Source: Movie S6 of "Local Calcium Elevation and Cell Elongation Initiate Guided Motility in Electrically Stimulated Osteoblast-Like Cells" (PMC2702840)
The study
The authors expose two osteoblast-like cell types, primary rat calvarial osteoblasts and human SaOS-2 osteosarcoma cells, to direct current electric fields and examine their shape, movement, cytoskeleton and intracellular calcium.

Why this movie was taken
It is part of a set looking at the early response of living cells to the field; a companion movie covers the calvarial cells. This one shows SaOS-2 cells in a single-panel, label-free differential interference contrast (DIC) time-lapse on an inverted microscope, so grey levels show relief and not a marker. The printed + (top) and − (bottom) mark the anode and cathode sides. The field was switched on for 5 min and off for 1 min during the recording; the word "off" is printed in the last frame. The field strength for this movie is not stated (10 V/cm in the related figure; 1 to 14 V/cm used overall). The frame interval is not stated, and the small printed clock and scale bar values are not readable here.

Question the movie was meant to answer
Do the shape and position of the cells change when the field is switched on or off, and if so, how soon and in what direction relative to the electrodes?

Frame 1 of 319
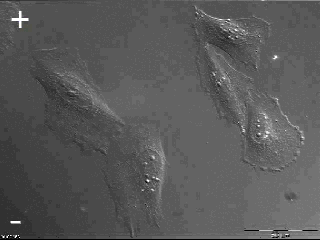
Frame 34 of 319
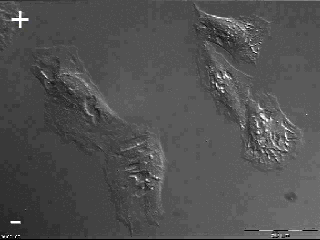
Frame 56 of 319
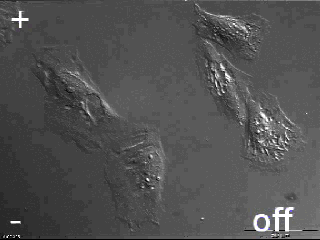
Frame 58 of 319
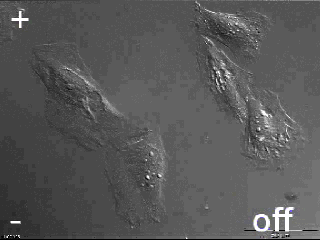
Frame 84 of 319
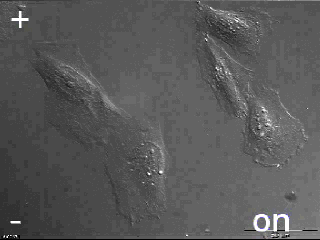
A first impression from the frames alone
The field switches coarse surface folding on and off reversibly, faster than any cell moves. Frames show smooth sheets becoming coarsely ridged in four exposures (ridged at 28-46, 85-128, 164-202, 242-283) and flattening after each switch-off (58-84, 137-162, 216-239, 299-319), while outlines mostly hold. In the last three exposures the change arrives within one recorded image. Slow directed movement and reorientation are the familiar responses to DC fields; a repeatable whole-surface buckling that tracks field state is less expected. Inference: cortical actomyosin tension, perhaps after calcium entry, buckles the membrane over an anchored base. Swelling of compartments, dorsal ruffling, heating or direct electromechanical stress on the membrane are alternatives.

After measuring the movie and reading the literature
Current reversibly ridges bone cells; cause unproven
In all five bone-tumour cells and all four current exposures the cell surface became coarsely ridged and then smoothed out again within about three images, but no test shows whether the electric field itself, warming or swelling is the cause, and the cells and two loose dots also slid together by a few pixels in three of the four exposures.

No test available here identifies the cause. There is no temperature control, inhibitor, polarity reversal or z-stack, and two predictions of the contraction reading did not hold: relief begins larger on the cathode half in only 4 of 20 cell-exposures, and textured cell area does not shrink at switch-on.

What is seen is robust within one field. All five SaOS-2 cells become coarsely ridged in all four exposures and flatten after each: 20 of 20 cell-exposures exceed both flanking flat images, also after image registration, while empty background texture is unchanged. Images are probably a minute apart, so onset within one image means within about a minute; flattening takes about three images. Printed labels do not mark the switches reliably. The first response is slower, but so is the background change, so priming is not supported.

Checking focus exposed an error of mine: the dot used earlier was the cell edge. Two dots tracked properly are equally contrasted with and without current, which makes focus alone unlikely. They also revealed a confound. Cells and dots slide together about 5-7 pixels toward the cathode in exposures 2-4 and back at every switch-off; exposure 1 does not show the forward slide. In Movie S5 all five patches, including a cell at the frame edge, mostly shift about 4-5 pixels toward the anode. These are the directions the authors mark as contraction-driven positional shift. A shared slide of specimen or stage would contribute to that measure; I do not know its origin, and have not tested the authors' other cells.

Warming is the strongest rival: background dims about 10% and recovers in step with the lowest right cell, but neighbours start at different times. Swelling is open because DIC polarity was mixed. Folding of the dorsal membrane is therefore an inference.

Ridges return partly to the same places after registration in 15 of 15 comparisons, one barely above its null. This is the least ordinary part, but fixed organelles or fibres could explain it.

In S5 only one of four calvarial regions ridges with current.

Fig. 6E of the source already shows the ridged state one minute after switch-on, as contraction. Reversal, repetition and pattern return are not in the text read. The finding is real and mostly printed; its mechanism is unproven.

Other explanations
(1) Warming, 0.35. For: empty background dims about 10% and recovers in step with R3 (left after one image off: background 0.28, 0.24, 0.41, 0.50; R3 0.40, 0.30, 0.31, 0.35; both slow in exposure 1); the rigid slide relaxes over a similar 3 images. A rough estimate (1.5 S/m, 10 V/cm, 0.4 mm channel, recalled values) gives about 600 W per square metre. Against: neighbours start at different times; exposure 1 has no slide; S5 slides the other way. Temperature was not measured.

(2) Focus change alone, 0.1. CORRECTION: my first report used a 'stationary dot' that was really the brightest pixel of a window containing the cell edge; that evidence is withdrawn. Dots properly tracked show no contrast difference (83 vs 82, p=0.17; 42 vs 46, p=0.56), although individual values are noisy. The dark smudge is softer with current (11.0 vs 13.4, p=7e-9) but does not move with the specimen, so it is probably dust in the optics (inference) and a poor focus marker.

(3) Rigid image shift: real, but removing it leaves relief at 20 of 20. One left-edge patch did not shift (it may include the printed plus).

(4) Swelling or vacuoles, about 0.2: DIC polarity mixed (skew in R3 -0.52 off, -0.09 on), inconclusive.

(5) Display gain: background texture unchanged, rejected.

(6) Priming by the first exposure: not supported; the background is slow too.

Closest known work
Nearest: PMC2702840 (source, opened): same cells, same switch-on change in Fig. 6E, called contraction; left as new are reversal at switch-off, repetition over four exposures and partial return to the same places, plus the rigid slide as a confound. PMC10997591 (opened, passages): reversible electro-inflation of epithelial cysts at 5-10 V/cm; multicellular, hours, lumen swelling, so different. PMC3042415, PMC4429568, PMC6920109 (opened by keyword): related electrotaxis papers, no ridging in the passages found. PMC5621068 (opened by keyword): names Joule heating as a known electrotaxis problem; supports a rival. PMC6018151 (abstract opening only): isolated contractile actomyosin sheets buckle.

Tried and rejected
Withdrawn: the 'stationary dot' focus evidence of a check (window included the cell edge); fixed-position dots of a check (the dots move); debris as a focus and drift marker (does not move with the specimen); unregistered pattern return, replaced by the registered test. Came out against the reading: cathode-first onset (4 of 20), area reduction (rises in 13 of 20), S5 repeat (1 of 4 regions). Inconclusive: fold versus vacuole; reading the clock's later digits. Rejected: display gain. Searches found no direct match.

